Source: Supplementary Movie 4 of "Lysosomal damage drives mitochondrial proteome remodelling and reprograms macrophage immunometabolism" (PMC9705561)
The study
The authors use human macrophages derived from induced pluripotent stem cells (iPSDM), damage their lysosomes without killing the cells, and ask whether other organelles, in particular mitochondria, are affected.

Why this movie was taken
It is a close-up of one region of a living macrophage treated with 0.5 mM LLOMe, a compound that damages lysosomal membranes. The authors compare two regions that differ in lysosome size; this one is described as having the higher density of small lysosomes. Lamp1-mNeonGreen, a lysosomal membrane marker, is magenta. MitoTracker Deep Red labels mitochondria, and its intensity is the readout of mitochondrial membrane potential; it is shown on a rainbow intensity scale (presumably blue low, red to white high). Three stacked panels show the same field: overlay (top), mitochondria (middle), lysosomes (bottom). Super-resolution live imaging, 30 s between frames, 21 frames; the printed number appears to be the frame number. When LLOMe was added relative to frame 1 is not stated. Scale bar 5 µm.

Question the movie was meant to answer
Do the mitochondrial signal and the lysosomes in this region change during LLOMe treatment, and if so how, when and where?

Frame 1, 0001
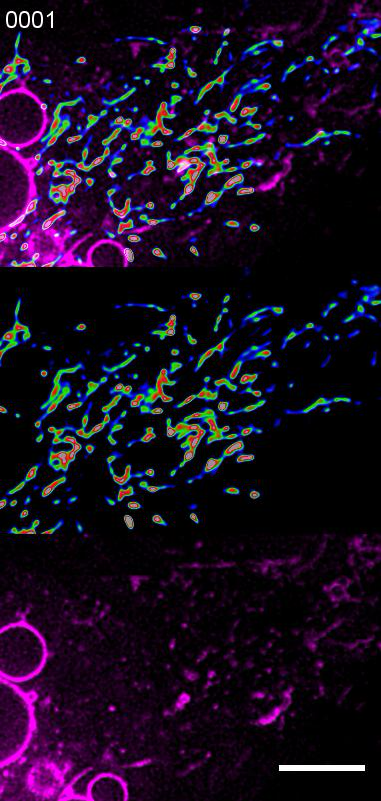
This is a stretch of macrophage cytoplasm where two organelle systems lie within a micrometre or so of each other. Lysosomes, outlined by Lamp1, digest cargo in an acidic lumen. Mitochondria pump protons across their inner membrane, and the resulting potential draws in MitoTracker. LLOMe is known to accumulate in lysosomes, where cathepsin C converts it into membrane-damaging polymers that let protons, calcium and proteases leak out. The experiment asks whether that injury reaches mitochondria that were not themselves targeted.

At this point the mitochondria are still polarised, judging by their strong MitoTracker signal. They form short rods, bent tubules and a few branched clumps rather than one long network, and signal varies even along single organelles. It is strongest in the central cytoplasm and weaker in slender mitochondria toward the far periphery, where thinner cytoplasm or focus could contribute.

Lysosomes come in two forms: a few vacuoles about 2–5 µm or more across, with continuous Lamp1 rims, dark lumens and small buds or tubules, and many faint puncta and short tubules scattered among the mitochondria. The large vacuoles may be swollen by LLOMe or simply typical of these macrophages. Lamp1 marks membrane, not leakage, so intact rims do not exclude damage, and this frame may not be an untreated baseline.

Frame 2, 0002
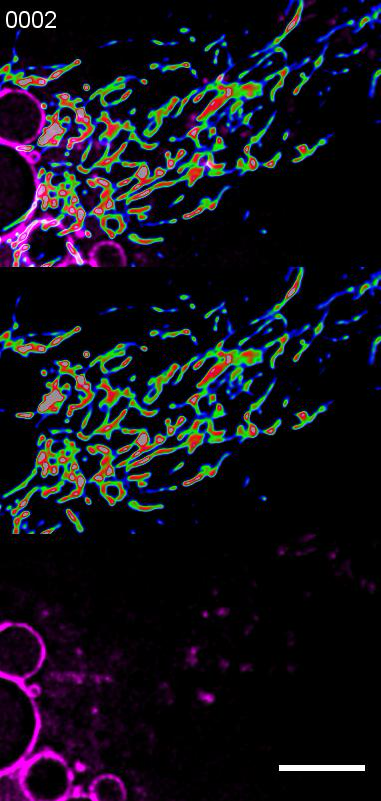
The mitochondria remain strongly polarised 30 s later, and those near the large vacuoles now give some of the highest MitoTracker signal. They also look longer and more branched, with a ring-shaped one and others lying along vacuole rims, while toward the periphery they run roughly parallel, probably along microtubules.

A burst of fusion or hyperpolarisation is a poor explanation, because nearly every mitochondrion has changed at once. More likely the optical section has shifted in depth: the mottled Lamp1 patch among the lower vacuoles is now a clean rim around a dark lumen, as expected when a cut moves from a vacuole's cap toward its middle. The fragmented appearance in my first note was therefore probably partly a matter of which slice was sampled.

The two largest vacuoles keep continuous rims. Fewer small Lamp1 puncta and tubules are visible, and the elongated peripheral one is gone, but the same shift could hide them, so this does not yet show lysosome loss.

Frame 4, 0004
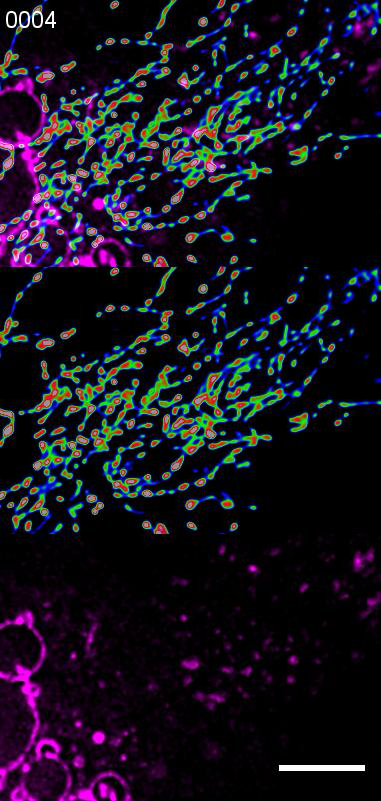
The mitochondria reach their strongest signal of the movie so far at 0003, when the section also fills with more of them, and then lose about a quarter of it by 0004 while taking on a pearled shape: tubules narrow into thin, weakly labelled threads between compact beads. Depth shifts probably cause much of the 0003 gain, but they poorly explain the mitochondrion lying apart near the lower vacuoles, whose two swollen ends stay in place while the bridge between them thins within about 30 s. Nearby, a curved row of beads remains joined by faint threads, so much of this is constriction, not completed fission. In other cells, pearling can follow calcium entry and osmotic swelling of the matrix (PMC13627768), but also laser exposure of red mitochondrial dyes (PMC11853634, fibroblasts). Ions leaking from lysosomes are one possible trigger here, not demonstrated.

Potential has not collapsed. The brightest cores shrink in the last step, which could be early depolarisation or just thinner tubules and focus.

Small Lamp1 puncta are again more numerous, supporting the view that their earlier scarcity was not lysosome loss. The large vacuoles persist with knobbly rims; an arch of Lamp1 membrane now caps the middle-sized lower vacuole, and the lowest small one shows Lamp1-positive material within its outline, perhaps internal membrane or an overlapping lysosome.

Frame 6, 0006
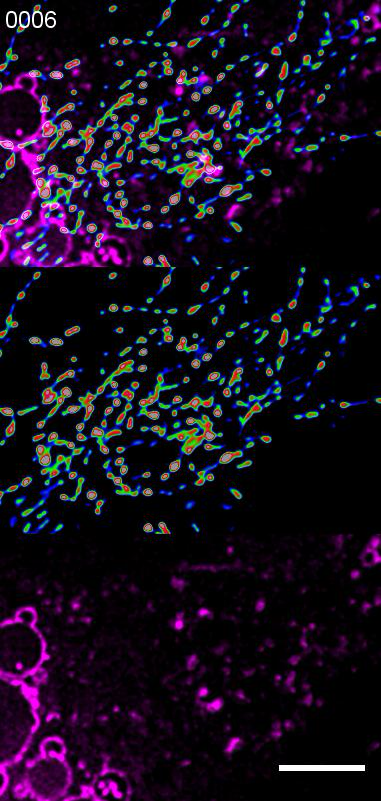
The mitochondria are fragmenting further: pearled tubules and branched clumps in the central cytoplasm have largely resolved into separate short rods and beads over one minute, with about 125 separate labelled pieces where there were about 90. Many threads between beads are now undetectable, though Drp1-driven fission cannot be told from bridges too thin to register.

Total MitoTracker signal keeps falling, to roughly three-fifths of its 0003 peak, mainly because the connecting tubule is lost. Most remaining beads keep top-level cores, so complete depolarisation is excluded; but the top level is the ceiling of the display, so a modest fall in potential inside the beads would not show. Toward the lower cell margin, the two-ended mitochondrion and part of the curved bead row fade stepwise. That could be local loss of potential, or a depth shift, since the adjacent vacuole's lumen stays filled with Lamp1 haze.

Small lysosomes are more conspicuous in the mid and outer cytoplasm. A bright cluster sits against a mitochondrial clump that stays branched and polarised, so proximity alone does not predict signal loss. The upper vacuole's bud now shows a lumen, and the lowest vacuole's contents persist while rearranging, favouring internal material over an overlapping lysosome.

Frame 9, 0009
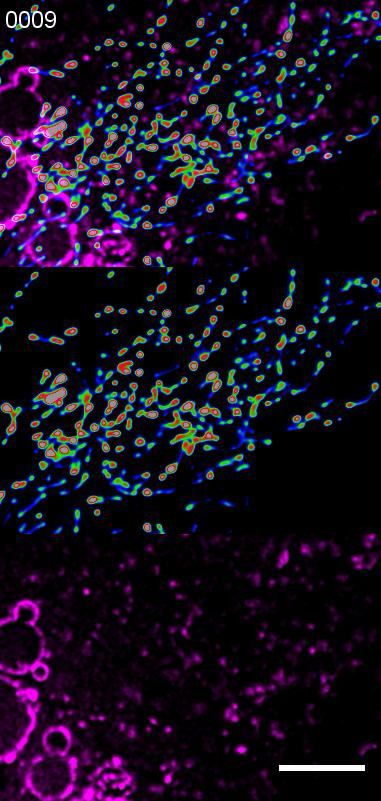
The mitochondria lose signal for about a minute, to roughly a third of the 0003 peak, then regain it within 30 s, so there is still no sustained loss of potential. At the low point, beads across the central cytoplasm shrink and many lose their top-level MitoTracker cores. By 0009 those cores are back, the curved bead row has partly recovered, and broad, strongly labelled mitochondria appear where the two largest vacuoles meet. A brief, reversible depolarisation is possible, but mitochondria also reappear in previously empty spots, and in the wider recording of this cell a neighbouring cell's mitochondria dim and return in the same frames. A shared depth shift is therefore the better explanation. Threads again link some beads, so some gaps at the low point were bridges below detection. Mitochondria toward the lower margin stay thin and weak.

The Lamp1 cluster has left the branched mitochondrial clump, which remains polarised; small lysosomes now appear as many scattered puncta. The upper vacuole carries a second, ring-shaped bud that persists for a minute, either budding or docking. On the middle-sized lower vacuole, the Lamp1 arch closes into a separate clear-lumened ring, as if a vesicle were forming or inflating there. The lowest vacuole's contents have become a more speckled mass, and its outline is less distinct. None of these changes reports leakage.

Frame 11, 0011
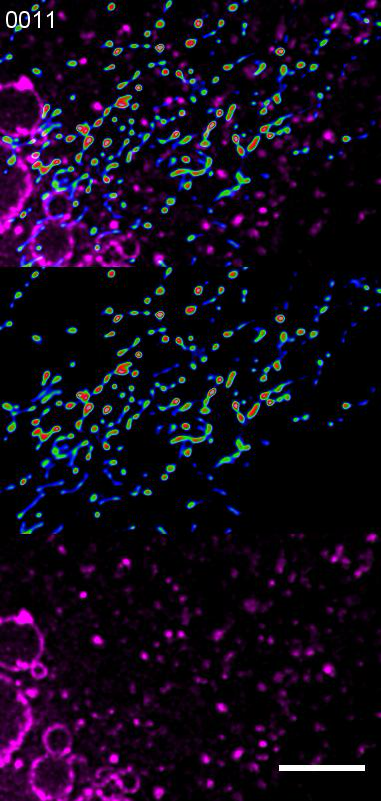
The mitochondria lose signal again, so the recovery at 0009 was brief. The decline is stepwise over one minute to a little over half of the 0009 level, and many beads can be followed in place: the pair below the branched clump drops from top-level MitoTracker to mid-scale, and the broad mitochondria beside the two largest vacuoles become thin and weak. The clump itself reduces to a curved tubule and separate beads. Mitochondria toward the far periphery weaken by about the same proportion as the rest, leaving strings of small beads. A few central beads keep strong cores, so any loss of potential is uneven.

Small lysosomes hold their number and brightness as the mitochondria fade, which argues against a general loss of focus or light. A depth shift could still contribute, because the two organelle populations need not lie at the same level: the large vacuoles' rims become fainter or hazier, and the upper bud changes from a ring to a solid cap. The upper vacuole itself is slightly narrower, about 2.9 µm against 3.2 µm at the start. The ring above the middle-sized lower vacuole persists, and the lowest vacuole's speckled mass now resolves into loops, probably internal or closely packed membranes. Because the last dip reversed, this one is not yet sustained depolarisation.

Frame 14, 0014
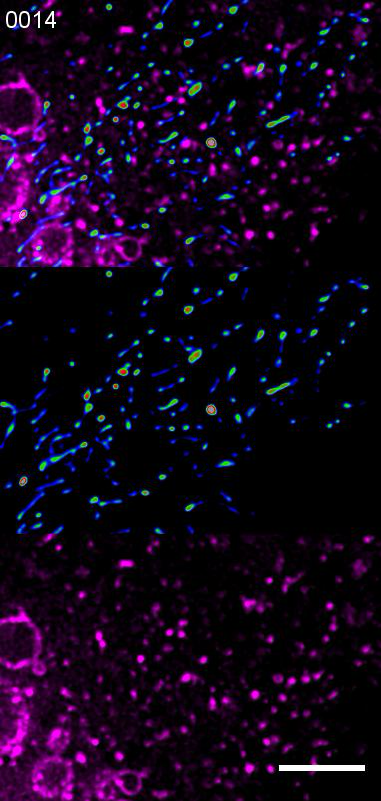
The mitochondria of the central cytoplasm lose signal at every step for 90 s, without the rebound seen at 0009, which makes a real fall in membrane potential more plausible. The curved tubule left from the branched clump still has strong MitoTracker cores at 0012, then thins and dims, and by 0014 only faint fragments remain nearby. Many neighbouring beads also dim roughly in place or vanish.

The loss is uneven. One rounded mitochondrion keeps a top-level core, and beaded strings at the far periphery hold until 0013 before weakening, so uniform dye bleaching cannot explain it.

The large vacuoles begin to change in the same interval. The ring above the middle-sized lower vacuole shrinks to a mottled clump, that vacuole's rim breaks into beads, and the largest vacuole's thin rim becomes thick and broken while Lamp1 haze fills its lumen. The upper vacuole keeps a continuous rim but narrows to about 2.7 µm. A plain focus loss would not spare it, so vacuole collapse or membrane remodelling is probable, though cuts nearer some caps remain possible.

Small lysosomes remain numerous and become brighter, with no sign of loss. Beside the lower vacuoles, the looped Lamp1 membranes give way to one clear-lumened ring. No consistent pairing of lysosomes with fading mitochondria is evident, so direct contact is not shown as the cause.

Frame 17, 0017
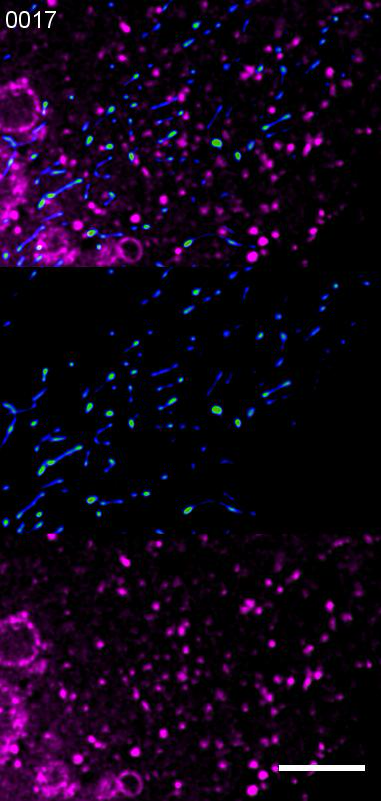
The mitochondria keep losing signal without a rebound, which strengthens the case for sustained depolarisation. The rounded mitochondrion that had resisted drops from top-level to mid-scale within 30 s to a minute and then plateaus, and the remaining strong cores in the central cytoplasm fade one by one until none is left. A short row of central beads dims while keeping its spacing. The clear-lumened lower vacuole barely changes, so depth shift is a weaker explanation nearby.

The far-peripheral strings now fade to about a third of their 0014 signal. Bleaching could therefore contribute more than I allowed, but tubules and beads beside the vacuoles hold mid-scale signal, so the loss remains uneven. Near the lower margin, a faint thread links two mitochondria, showing that apparent gaps need not be fission.

The largest vacuole loses its rim: by 0015 only fragments of the Lamp1 outline remain, and by 0017 puncta and haze occupy its place. The ring above the middle-sized lower vacuole is gone and that vacuole is a mottled patch. The upper vacuole keeps its rim while narrowing to about 2.5 µm with a hazier lumen, and its lower bud disappears by 0017. Collapse into small membranes is a likely reading, but Lamp1 cannot show whether contents escaped.

Small lysosomes remain abundant; several large, round ones gather near the lower margin, perhaps swollen or newly in focus.

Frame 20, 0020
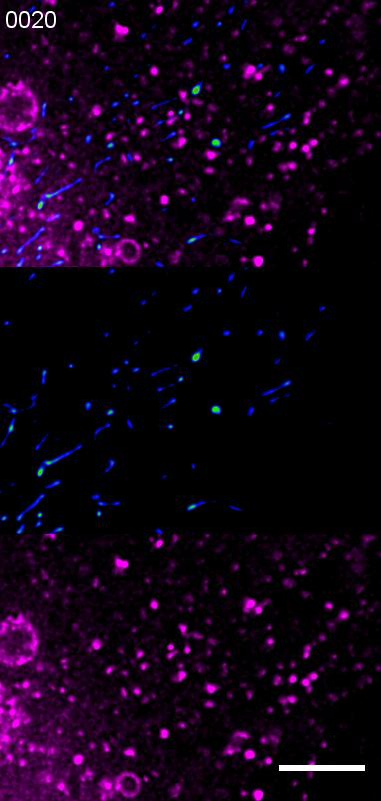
The mitochondria continue to lose signal without recovering as a population, now for about three minutes since 0014, so sustained depolarisation is the best reading. The long tubule beside the lower vacuoles keeps its shape and position while its MitoTracker signal falls gradually, by about a third since 0017, and central beads dim in place. Loss of signal therefore does not require fragmentation. The clear-lumened vacuole barely changes, making depth shift a weak explanation for organelles near it, though bleaching could still contribute.

The loss remains uneven: the rounded mitochondrion holds its mid-scale plateau. Above it, a faint, elongated mitochondrion becomes compact with a top-level core at 0019, then falls to mid-scale within 30 s. It may have contracted, moved into focus or briefly repolarised.

Small lysosomes remain numerous, with no wholesale loss. The upper vacuole keeps its rim, but more Lamp1 haze fills its lumen. The mottled lower vacuole loses its outline as haze spreads through the neighbouring cytoplasm, leaving only puncta there, as already happened to the largest vacuole. Collapse, rearrangement or local defocus could each explain this, and none demonstrates rupture.

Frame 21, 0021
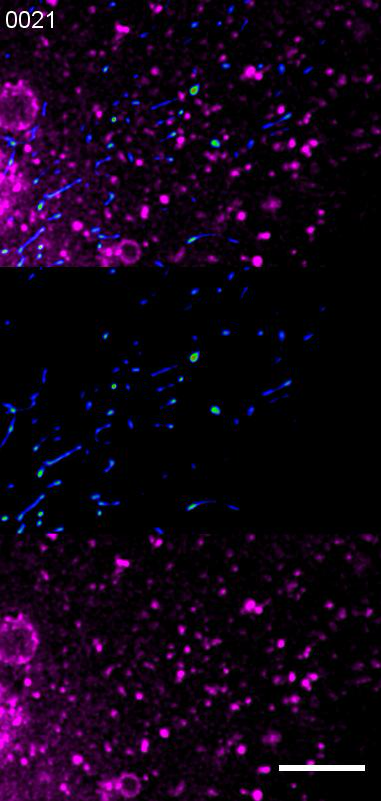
The mitochondria stop losing signal in this last 30 s, and about half of those still visible brighten slightly. The rise, under a quarter overall, is smaller than the earlier flicker at 0009, and mitochondria in another region of the same cell brighten in the same frame, so a small shift in depth explains it at least as well as recovery. The population remains close to the bottom of the scale, at roughly a tenth of its starting signal; fainter mitochondria may lie below the display threshold. The long tubule beside the vacuoles holds steady, and the two compact, mid-scale mitochondria persist. Near the lower margin, the faint thread reappears, arching from one mitochondrion almost to its neighbour, so this gap again reflects a bridge near the detection limit rather than settled fission.

Small lysosomes are still moving and regrouping: a loose Lamp1 cluster near that margin disperses, but puncta remain abundant. Only the upper vacuole, now about 2.4 µm across instead of 3.2 µm, and the clear-lumened one still show rings.

Over about 10 minutes, mitochondrial signal fell unevenly while small Lamp1-positive lysosomes remained and large vacuoles shrank or lost their rims. Leaked proteases or ions could link the two, but Lamp1 cannot show leakage, and this movie alone cannot exclude bleaching or establish LLOMe as the cause.

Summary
Lysosomes digest cargo inside Lamp1-bearing membranes, while mitochondria maintain the potential that retains MitoTracker. LLOMe is known to injure lysosomes; the movie asks whether mitochondria suffer too. At 0001–0003 (0–1 min), the mitochondria are strongly polarised and include branched tubules; signal peaks at 0003, partly through a depth shift. From 0003–0004 (1–1.5 min) many are pearled, with strong beads joined by faint threads, and by 0006–0011 (2.5–5 min) most appear as short rods and separate beads, some still linked. Their signal falls to about a third of the peak by 0008, rebounds briefly at 0009 (4 min), then falls through 0014 and 0017 (6.5 and 8 min) to less than a tenth at 0020 (9.5 min). A few tubules and compact beads retain low to mid-scale signal at 0021 (10 min); the slight final rise is not evidence of recovery. Small lysosomes become more conspicuous up to about 0008–0010 and remain abundant. The upper vacuole shrinks from about 3.2 to 2.4 µm, and the largest vacuole and a lower one lose their rims between 0013 and 0020, leaving puncta and haze.

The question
The movie answers this partly. MitoTracker signal falls markedly from its peak at 0003, most steadily from 0009 to 0020, with the periphery lagging slightly and then catching up; 0003, 0008, 0014 and 0020 show the sequence. Organelles dimming in place at 0014–0020 support depolarisation. Bleaching and focal drift may contribute, and the dip and rebound around 0009 is probably focal because a neighbouring cell shares it. In the companion recording of the same cell, the region with large lysosomes loses about 70% of its peak signal by 0005, when this region has lost about 35%. The loss thus differs within one cell, which uniform bleaching would not predict. Small Lamp1-positive lysosomes persist; their number rises from 0002 and levels off near 0010, but recruitment, swelling and a changed focal plane cannot be separated. Without an untreated baseline, the LLOMe addition time or a leakage marker, the movie cannot show that lysosomal damage caused the decline.

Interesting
First, mitochondria pearl by 0003–0004, while their beads remain strongly labelled. Calcium entry or osmotic stress might reshape them before depolarisation (PMC13627768), but laser exposure of red mitochondrial dyes can also cause pearling (PMC11853634). I am moderately confident that pearling comes first, because bead cores sit at the display ceiling and could hide a small early fall. Unlabelled or dimly lit controls, calcium chelation, and Drp1 inhibition with a matrix marker would separate these.

Second, neighbouring mitochondria differ: a rounded one keeps a strong core until 0014 and holds mid-scale signal afterward, while others vanish. This could reflect local exposure or individual resilience. Confidence is moderate; volumetric imaging with a potential-independent mitochondrial marker and a galectin-3 damage reporter would test it.

Third, vacuoles remodel as the mitochondria fade: an arch on a lower vacuole closes into a ring by 0009 and disappears by about 0015, and the largest vacuole's rim breaks into puncta by 0017 while the upper one only shrinks. Large vacuoles elsewhere in the same cell also lose their rims late. Collapse or membrane fragmentation seems likelier than focus alone, with moderate confidence; three-dimensional imaging with luminal dextran and correlative electron microscopy could tell.

